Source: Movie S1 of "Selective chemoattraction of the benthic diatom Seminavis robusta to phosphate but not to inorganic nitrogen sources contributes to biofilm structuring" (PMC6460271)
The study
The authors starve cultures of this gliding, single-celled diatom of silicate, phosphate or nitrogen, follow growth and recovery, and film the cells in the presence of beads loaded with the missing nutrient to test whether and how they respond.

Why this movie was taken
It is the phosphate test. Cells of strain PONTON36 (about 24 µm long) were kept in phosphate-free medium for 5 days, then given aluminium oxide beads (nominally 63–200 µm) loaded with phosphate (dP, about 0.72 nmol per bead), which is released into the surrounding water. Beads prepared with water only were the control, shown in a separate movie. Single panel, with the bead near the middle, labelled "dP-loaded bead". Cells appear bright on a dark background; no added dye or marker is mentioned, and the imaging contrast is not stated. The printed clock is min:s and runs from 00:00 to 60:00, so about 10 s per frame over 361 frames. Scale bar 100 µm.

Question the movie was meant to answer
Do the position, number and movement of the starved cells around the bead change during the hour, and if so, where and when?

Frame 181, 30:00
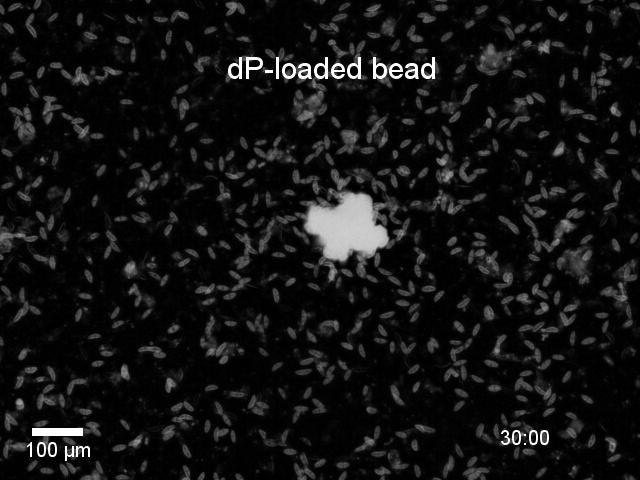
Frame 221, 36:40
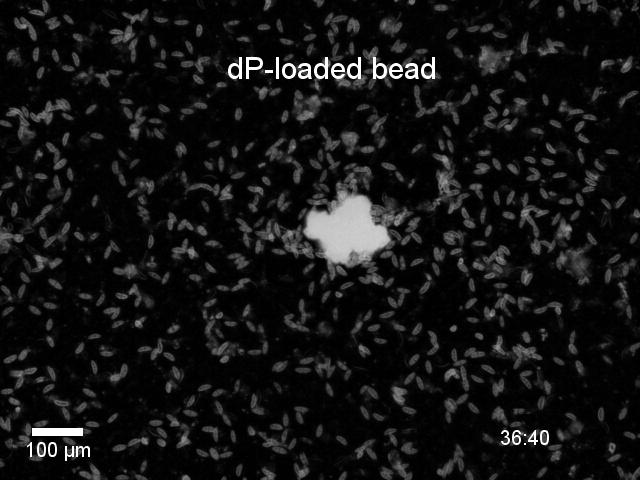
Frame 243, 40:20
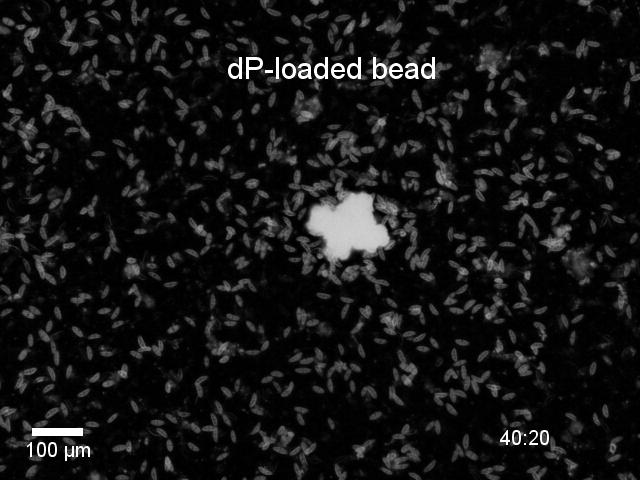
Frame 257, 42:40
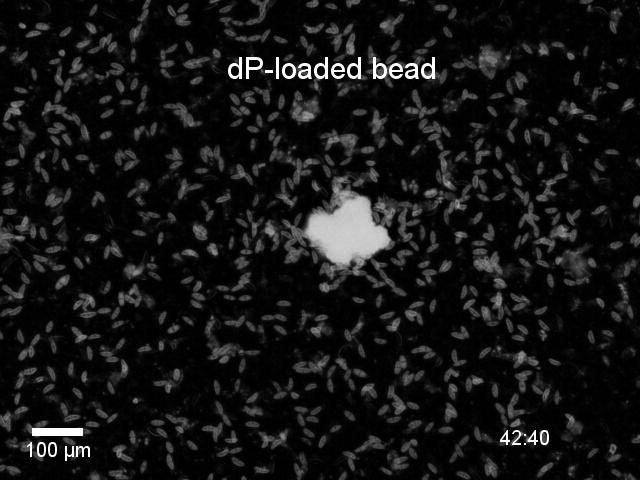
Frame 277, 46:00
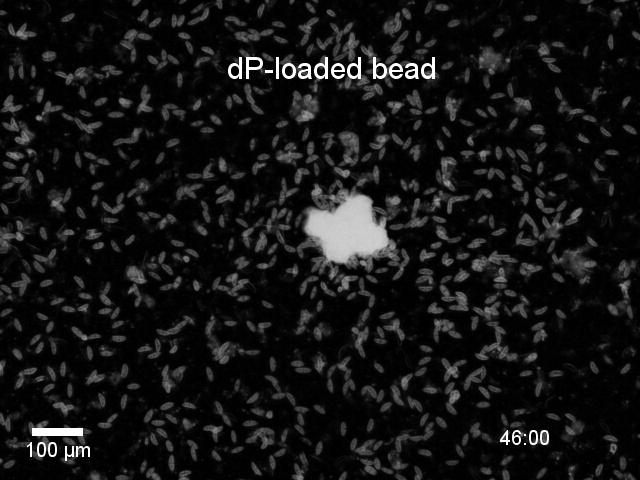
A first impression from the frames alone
Cells accumulate about sixfold without slowing, so reversal or turning near the source is probably what is biased. The notes' measurements give cell cover near the bead rising about fourfold by 30 min and sixfold by the end, while about three in four nearby cells still change place every 10 s and tracked glides stay near 3 µm/s. Stacks at the edge disappear within about 30 s. This argues against simple stopping or gluing by mucilage. Farther out, steps run inward only about 54% of the time, so either that weak bias is enough over tens of minutes or a stronger turn-back response operates close to the bead, where tracking is hardest.

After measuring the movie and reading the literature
Diatoms reverse more when leaving a phosphate bead
In one movie, phosphate-starved gliding diatoms gathered round a phosphate-loaded bead and kept moving there, and, measured more than 100 µm away, cells heading off from the bead reversed nearly twice as often as cells heading towards it.

Two things could not be tested: whether the result repeats, as only one phosphate movie is supplied, and whether the same bias works within about 150 µm of the bead, where the crowd forms.

Phosphate-starved Seminavis cells do crowd round the bead. Within 100 µm, cover rises just over fourfold and detected cells 2.6- to 3.6-fold. 'Sixfold' needs the lowest early value; the ground by the bead began bare, and the final excess over distant ground is two- to threefold. Water, ammonium and nitrate beads show no crowd.

The cells do not gather by parking. Beside the bead the share unmoved over 10 s falls from 0.72 to 0.12-0.24, below that far out, and arrivals stay no longer there, although short stays also occur near the control bead. Resolved steps are about 2 µm/s everywhere, but fast steps and sharp turns are missed, and the paper's own tracks show faster cells near the bead.

The reader guessed that reversal is biased. I followed steps along the body axis over three frames and subtracted chance matches. Between 20 and 50 min, beyond 100 µm, about 336 of 1,153 resolved moves after an inward step were reversals (29%), against 446 of 865 after an outward step (52%). Round the control bead it was 35% and 38%. The difference holds under three link settings, in all four quadrants and beyond 370 µm; it is missing before 20 min, for four fake centres and for the nitrogen beads. Pauses were not longer after inward steps. The raised outward rate is clear; the lowered inward rate only just differs from the control.

Some results go against this as the full story. The near-bead rise began at 15-20 min, before the far bias was measurable. At 100-150 µm no bias was seen, within 100 µm it is unresolved, and after 50 min it is not resolved. Nearly half the linked cells were lost by the third frame. A simulation gives no crowd without bias and enough with half of it, but is too low at 22 min and too high late with the full bias. Steering, or a separate response close in, may add.

The paper plots the crowd, speed and distance (Fig. 3) and states in one clause that forward steps towards the bead are more or longer. The 2016 silicate study in this species found longer persistence up-gradient. What is left as new is the reversal rate split by heading, for phosphate, in one movie. That phosphate is the cue is inferred.

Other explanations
Stopping, gluing or slowing at the bead: AGAINST: lower stationary share and no longer stay by the bead. FOR: clumps at the edge are poorly resolved. As main cause 0.05.
Steering (turning to face the bead) or a separate response close in: FOR: turns above 30 degrees per 10 s are lost to the linker, fewer movers are linked near the bead (0.16 against 0.22-0.27), the early rise precedes the far bias, and 100-150 µm shows no reversal bias. AGAINST: none measured. As main cause 0.15.
Faster or newly mobile cells alone (orthokinesis): mobilisation is real: stationary share falls from about 0.87 to 0.45 field-wide, earlier near the bead, though part of that is dilution by arrivals. AGAINST as main cause: equal resolved step speeds across rings, no crowd in the unbiased simulation. The paper's hand-checked tracks do show speed rising near dP beads (Fig. 3c), which my truncated steps could miss. 0.05.
Linking or density-gradient artefact: AGAINST: shuffled-frame background, fake centres, control bead, three link settings. 0.03.
Flow, drift or focus: AGAINST: bias in all quadrants, bead jitter about 1 px. FOR: whole-field count rises 26%, so some cells may come into focus or off debris. 0.02.
Attraction to earlier arrivals instead of phosphate: a different cue for the same behaviour, not separable in this movie once a crowd exists; about 0.05-0.1.

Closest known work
Nearest: PMC4742965 (opened; Results, Discussion and part of Methods read): same species, silicate beads. Same: run-reverse movement, longer persistence and preferential forward movement up the gradient, a biased random walk, cells not slowed near the bead. Differs: silicate; persistence fitted to whole groups of tracks (29 and 34 cells), not split by heading; mean sine angle unchanged, read as excluding directed orientation at reversals. Left as new: reversal probability split by heading, for phosphate, with control.
PMC6460271 (opened, source): same movie; counts, speed, final distance; longer forward steps stated but not shown.
PMC11962607 (opened by keyword): glide/reverse/pivot/stop model including Seminavis; no gradient in the passages shown.
PMC6331598 (opened by keyword): silicate against pheromone choice; nothing on reversals found.
PMC8217010 (opened by keyword, no match). PMC8390861 and PMC13056149 (not opened, abstract openings only): bacterial run-length bias; diatom path curvature. The pheromone tracking paper the source cites (Bondoc, Lembke et al. 2016) was not found in the searches, so it is unread.

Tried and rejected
Axial displacement histograms on all detections: swamped by stationary cells, replaced by mover-only linking. First detection script returned nothing, rewritten. Inward-step share as a test of taxis: measures net flow, 0.49-0.51 late near the bead, 0.58 in the control's inner ring. An outward-spreading mobilisation wave: not upheld; inner cohorts of 6-7 cells are too noisy and arrivals dilute the share. Comparing motility levels between the dP and control movies: the control starts far more mobile and fluctuates. Reversal bias inside 100 µm: tried, too imprecise.

